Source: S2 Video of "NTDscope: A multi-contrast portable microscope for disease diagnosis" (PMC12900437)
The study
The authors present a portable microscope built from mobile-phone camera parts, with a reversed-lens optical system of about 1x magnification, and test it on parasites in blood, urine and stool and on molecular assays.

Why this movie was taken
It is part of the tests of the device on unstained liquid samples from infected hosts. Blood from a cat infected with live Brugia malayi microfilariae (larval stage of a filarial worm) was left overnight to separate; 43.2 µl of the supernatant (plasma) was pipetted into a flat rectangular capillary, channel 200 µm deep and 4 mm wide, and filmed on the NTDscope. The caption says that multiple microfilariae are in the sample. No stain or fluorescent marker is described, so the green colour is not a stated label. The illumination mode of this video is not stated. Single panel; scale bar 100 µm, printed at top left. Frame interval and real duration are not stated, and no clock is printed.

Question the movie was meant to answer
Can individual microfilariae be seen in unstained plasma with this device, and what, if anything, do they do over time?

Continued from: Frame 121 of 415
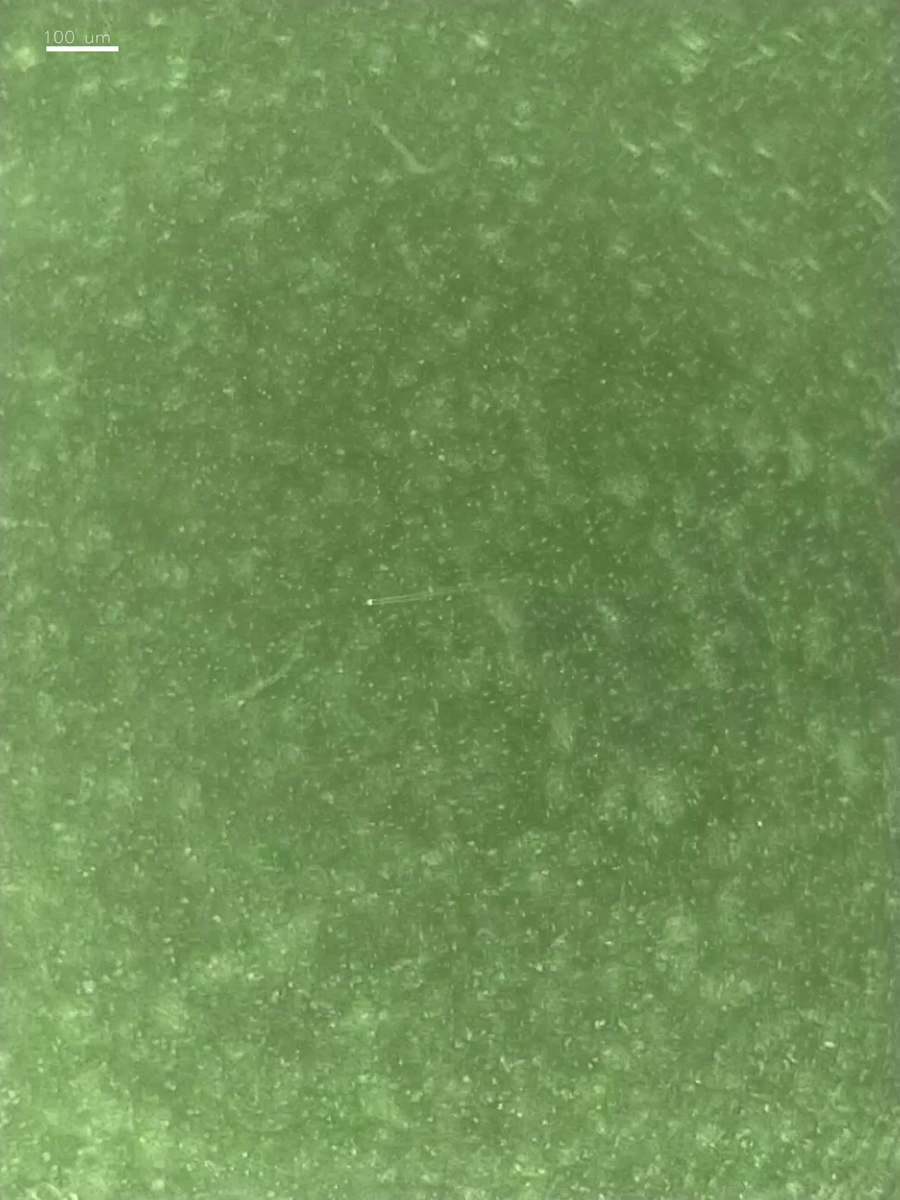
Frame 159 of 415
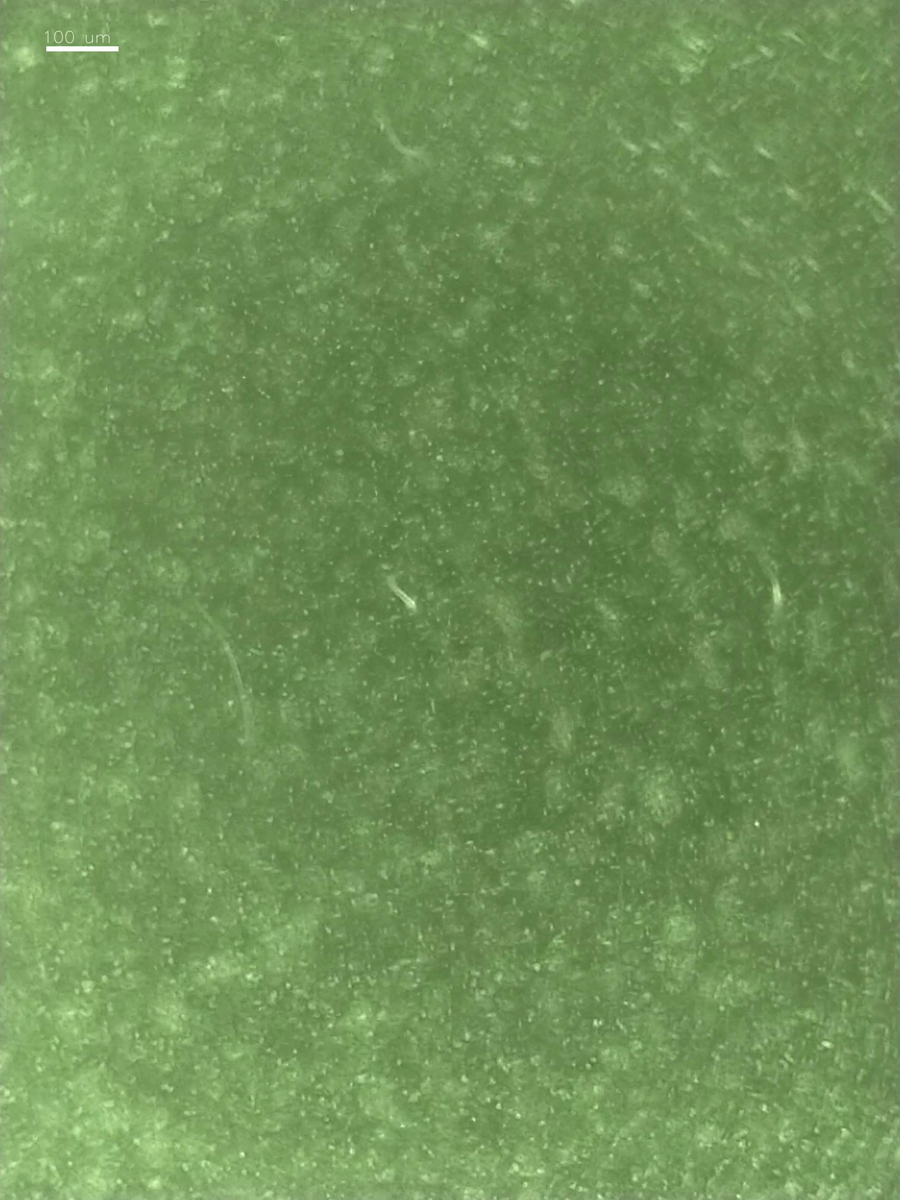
The larvae resume lashing, so the stillness in my last note was only a pause. The first larva gives up its slanting line within six frames, curls into a small hook, then by frame 146 opens into a smooth arc about 210 µm long, which it holds to the end. This second quiet spell after vigorous bending fits movement in bouts. The arc crosses the site of its old line, so the worm has swung around rather than clearly travelled.

The central larva flexes into a shallow U, straightens, kinks brightly at frame 150 and reopens, then tilts until only about 50 µm is sharp. That segment again looks doubled in a new posture, which favours two body or sheath edges over a hairpin fold. The distant larva collapses to a brilliant point and a compact kink, then reopens as a faint curve, as expected if its muscles folded it in depth and then released it.

On the far side of the central larva, the fourth larva returns to focus: a bright point wanders between frames 142 and 152, then opens into a hook and a curved segment of about 80 µm. The specks creep by only about 3 µm, again arguing against flow.

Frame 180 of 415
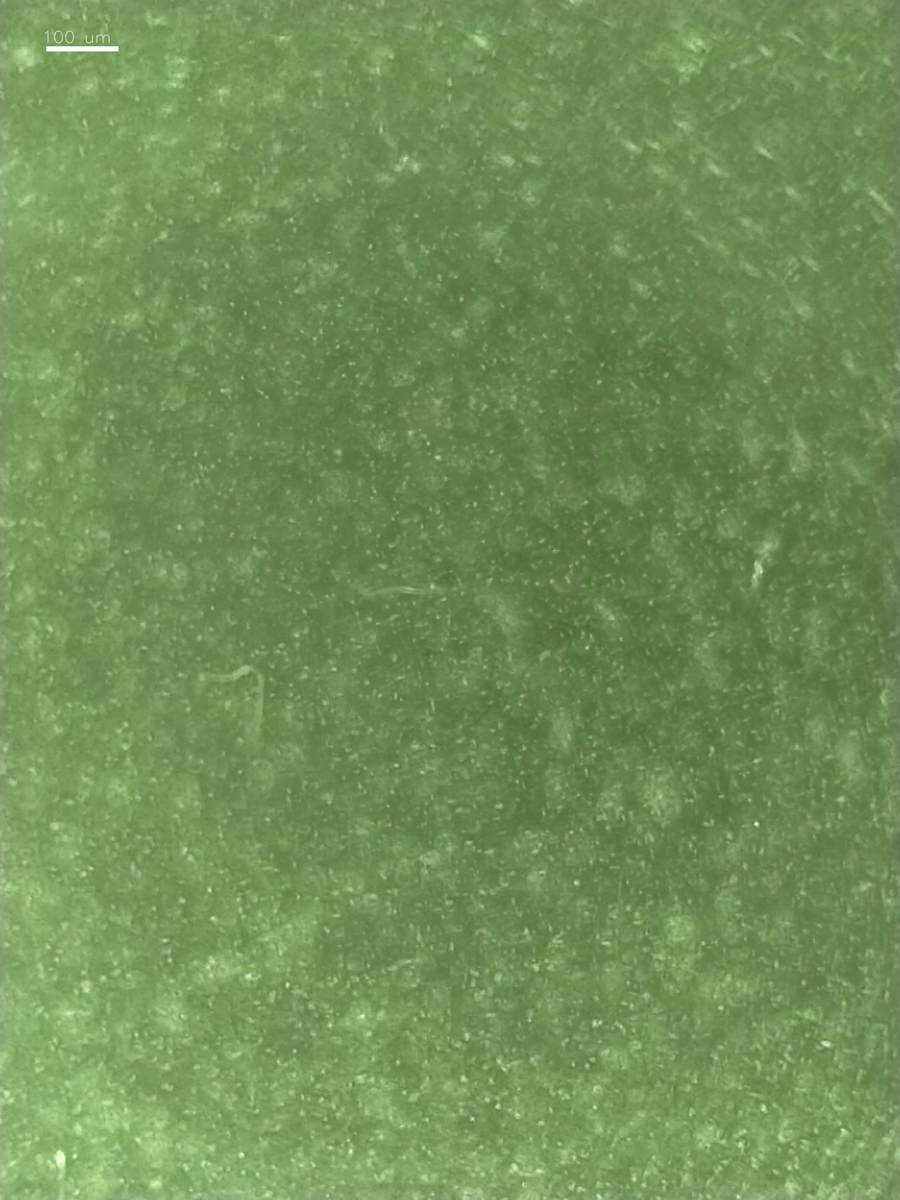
The first larva ends its quiet spell by folding up tightly, then releases the fold. Its upper end hooks and brightens by frame 163, and by frame 166 the smooth arc is a compact zigzag with several bright points. It stays bunched as a small hook or loop until frame 177, then reopens within three frames into a bent hook about 150-170 µm long. Muscles on opposite sides probably contracted at closely spaced positions along the body, then relaxed, letting internal pressure and the cuticle help straighten it. The coil sits on the arc's old track, so this bout again brings little travel.

The fourth larva, beyond the central one, straightens its curve into a slanting line, holds it through frame 169, then hooks and compacts into a bright kink. The central larva passes through a bright hook and zigzag and reopens to about 115 µm, while the distant one flexes through an S and ends mostly unresolved. At the field's corner, the fifth larva swings a short bright segment into view by frame 177. At the opposite edge a bright body flashes at frames 161 and 168-169, probably a sixth larva partly outside the view. The specks barely creep, so flow does not explain these bends.

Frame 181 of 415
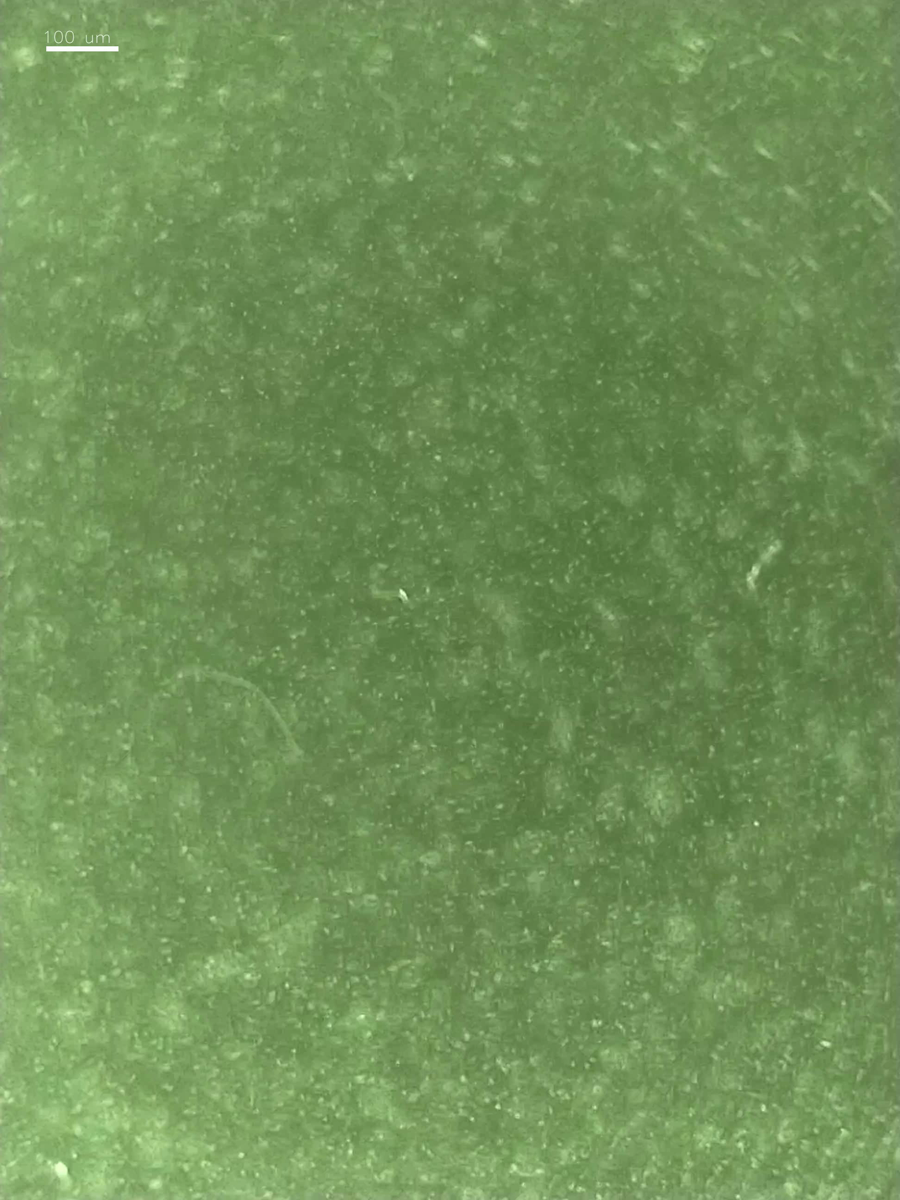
The first larva finishes releasing its fold within one frame. Its bent hook opens into a smooth arc about 210 µm long, and its free end sweeps outward, past where the hook had hung. The muscles that held the sharp bend have probably relaxed, while internal pressure, the springy cuticle and perhaps opposing muscles straightened the body. Recovering full length again fits unfolding rather than growth or stretching.

The central larva does the reverse over the same frame. Its nearly straight, doubled segment collapses to a brilliant point with a faint arm of about 40 µm that seems to hook at its far end. The point lies on the old body line, so this stretch has probably tilted toward the lens without swimming away. The larva beyond it loosens its kink into a slanting segment of about 70 µm. Neighbours folding and unfolding at once among nearly still specks suggests each larva drives its own strokes, rather than flow or vibration bending them together.

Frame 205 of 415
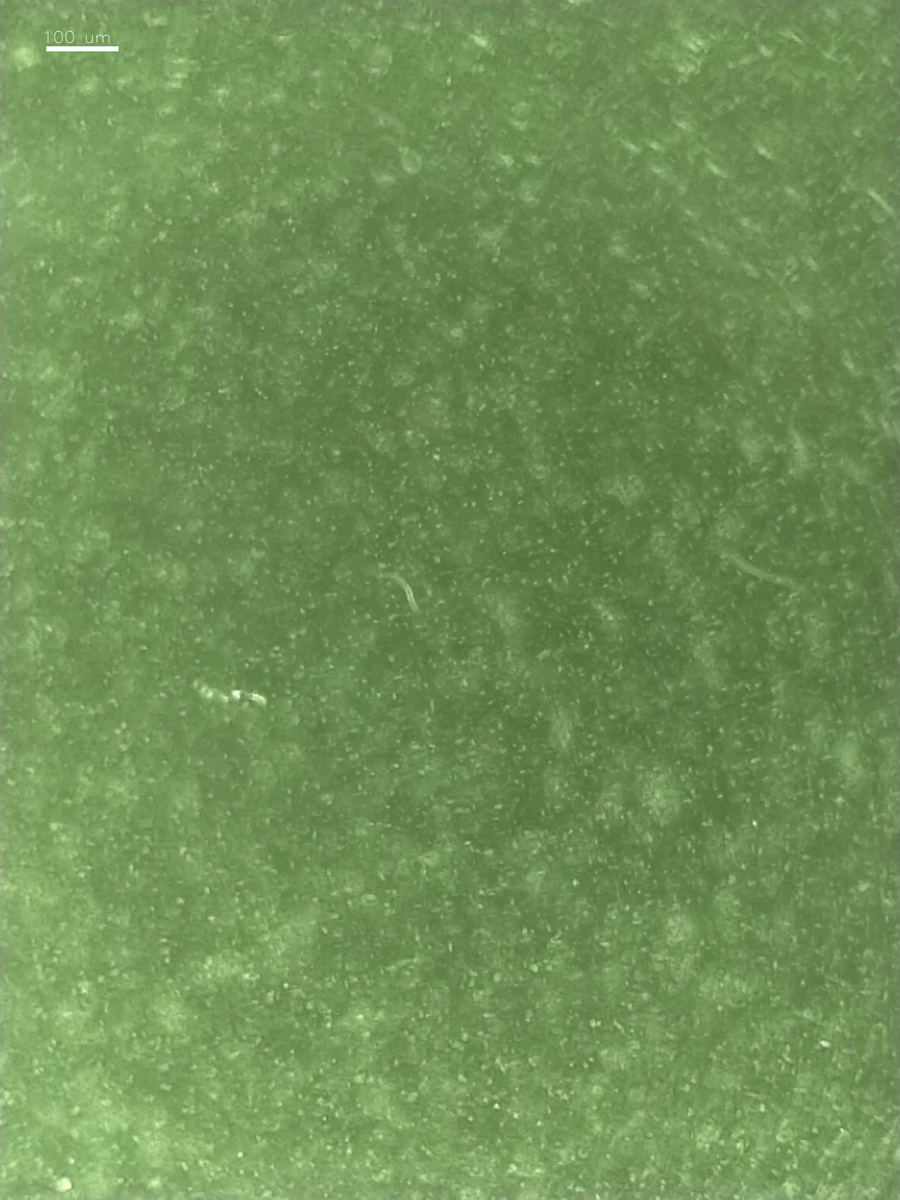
The larvae keep alternating between folding and unfolding, each on its own schedule. The first larva straightens its arc into a slanting line by frame 185, holds it through frame 193, then fades as its body probably leaves focus. It returns by frame 201 as a level segment with bright ends and shortens to a beaded row of about 95 µm. Several closely spaced bends, each tilting toward the lens, would give such beads, as in its earlier zigzag.

The larva beyond the central one does the opposite, releasing a bright hook into a slender curve by frame 193, bending into a J at frame 201 and reopening within four frames. The central larva unfolds from its bright point into a curve of about 65 µm with doubled edges, again favouring body or sheath outlines. The distant larva kinks, straightens, then forms a faint terminal loop.

At the field's corner, the fifth larva's bright segment broadens, lengthens into a slanting rod and shrinks to a spot, so it too is alive and reshaping itself. The specks barely shift.

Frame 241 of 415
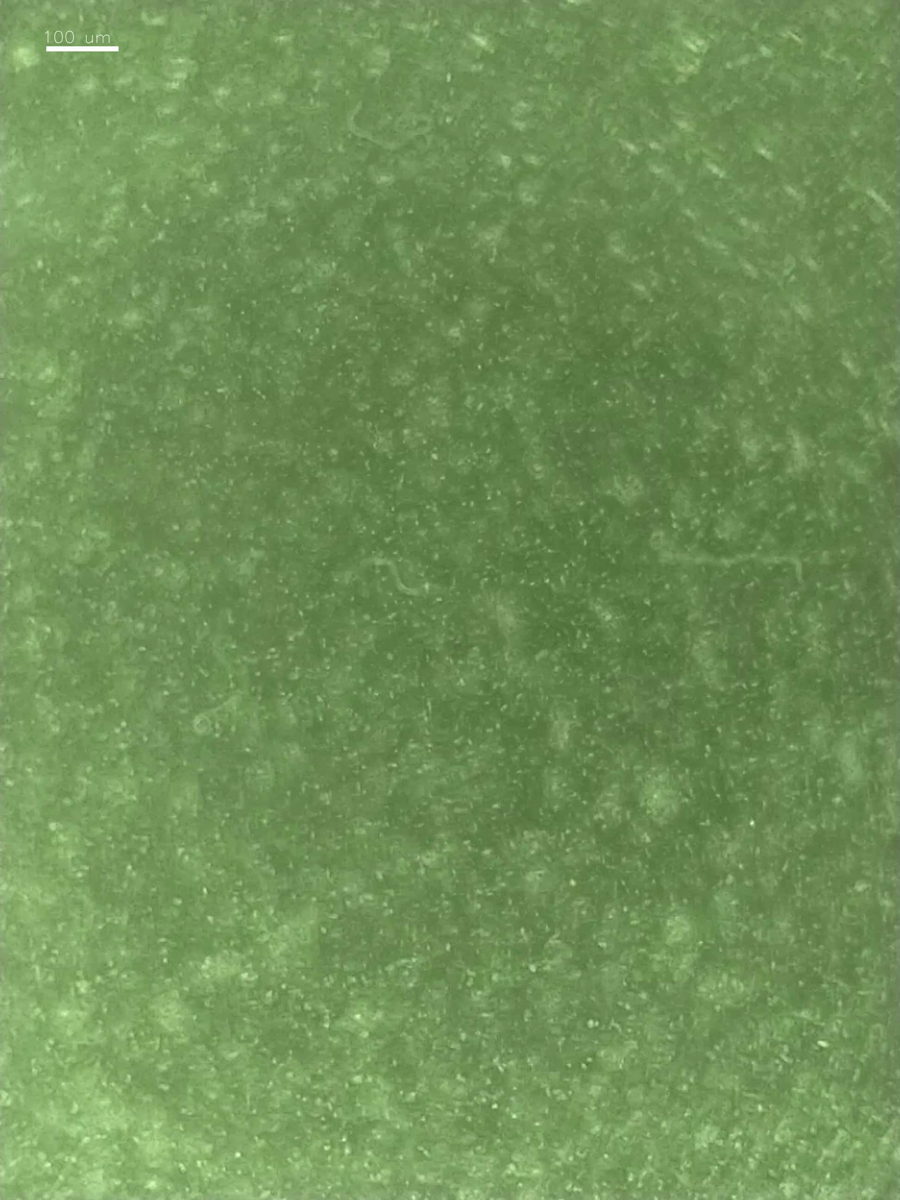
The larvae now spend more time extended, and each keeps its own rhythm. The first larva draws its beaded fold into a brilliant clump about 40 µm long at frame 208, then releases it into a bright-tipped slanting rod by frame 211. By frame 217 it is a faint, slender line, traceable for about 180 µm with a fainter stretch beyond. It loses its brilliant points as it straightens, which supports reading them as body stretches turned toward the lens. It holds this posture through frame 229, another quiet spell between bouts, then bends and ends as a faint small loop near the same site.

The other three keep moving meanwhile. The central larva swings between flat and steep curves and ends as a shallow S. The larva beyond it steepens and ripples, then straightens to about 200 µm with a bent end, so its earlier short segments were only part of it. The distant larva arches, kinks and finally curls into an open hook. At the field's corner, the fifth larva's bright end comes and goes. The specks barely drift.

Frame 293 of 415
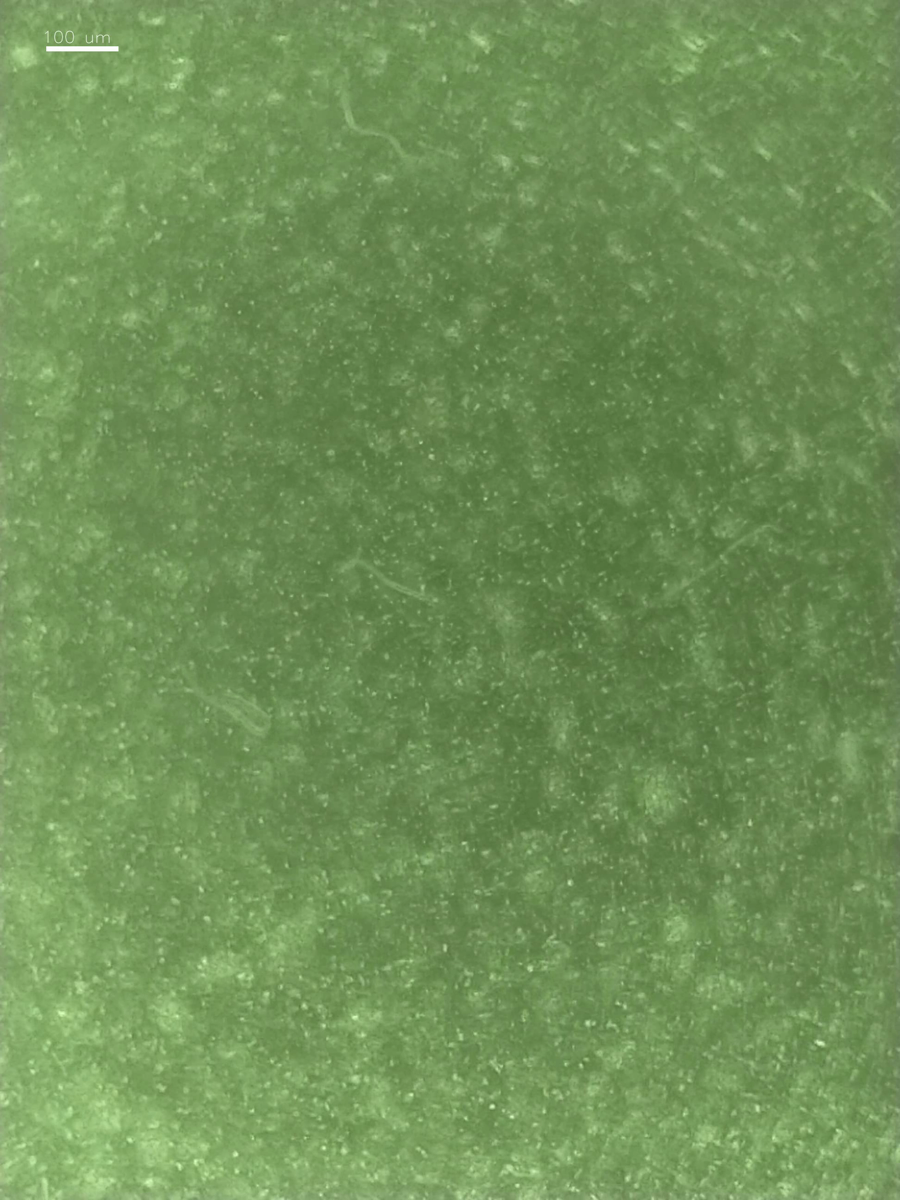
The larvae keep lashing without leaving their sites, and the first one goes through a full release and refolding. By frame 250 its loop has opened into a slanting line of about 220-240 µm, matching its earlier full-length views. It dims, kinks and straightens again by frame 276, coils compactly by frame 284, then ends as a broad bundle of fine parallel lines. The bundle is far wider than one worm, so the body has probably doubled back on itself, although a stroke faster than the exposure could also smear it. Strong contraction along one side would make such a fold.

The central larva flexes from a steep arch through a small S to a doubled-edged curve, then nearly holds it from frame 276, another quiet spell while its neighbour coils. The larva beyond it ripples, then swings into a slanting line. The distant one uncoils, curls into a nearly closed loop at frame 279, and reopens to end as an S. The specks creep together by about 4 µm, so these independent rhythms remain best explained by each worm's own muscles.

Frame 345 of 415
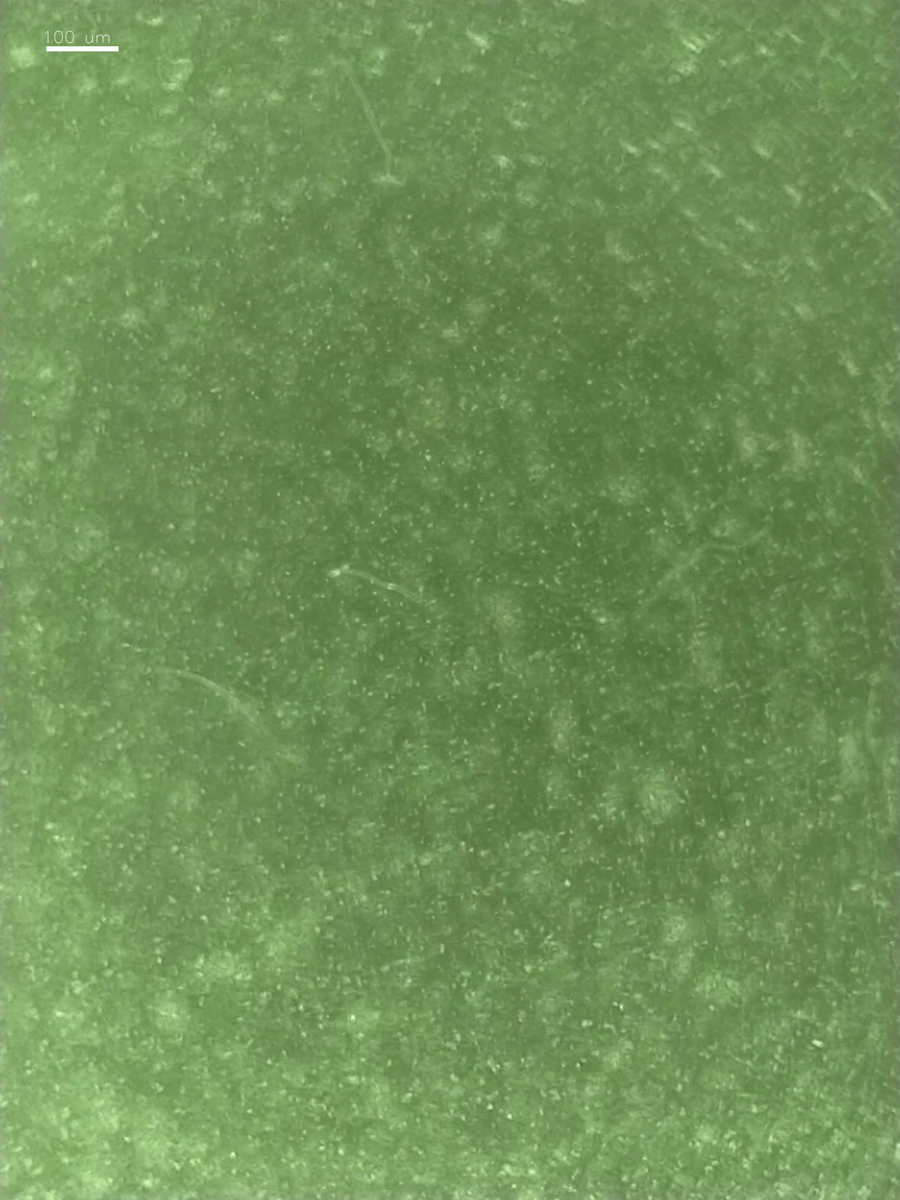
The first larva unfolds and then rests, while its neighbours keep lashing. Its bundle becomes a faint loop by frame 310, favouring a doubled-back body over a smeared fast stroke. By frame 319 it has opened into a smooth arc, and it holds nearly that shape to the end, with about 230 µm now traceable. Opposing muscles are probably near balance, with internal pressure and the cuticle helping keep the body extended.

The central larva rests until about frame 310, then takes over as the active one. It bends into a shallow S by frame 319, brightens at both ends by frame 322 and again by frame 336, and flattens as its ends probably tilt. Paired bright bars at frame 328 again fit two body or sheath edges.

The distant larva shrinks to a bright point, nearly vanishes, returns as an arch, loops at frame 339 and ends as a slanting rod. The larva beyond the central one flattens, fades and ends as a shallow S. At the field's corner, the fifth larva stretches out as a slender line and then loops. At the opposite edge, a sixth shows bright spots and, by the end, a slender rod. All remain near their old sites among slowly creeping specks, so lashing still brings little travel.

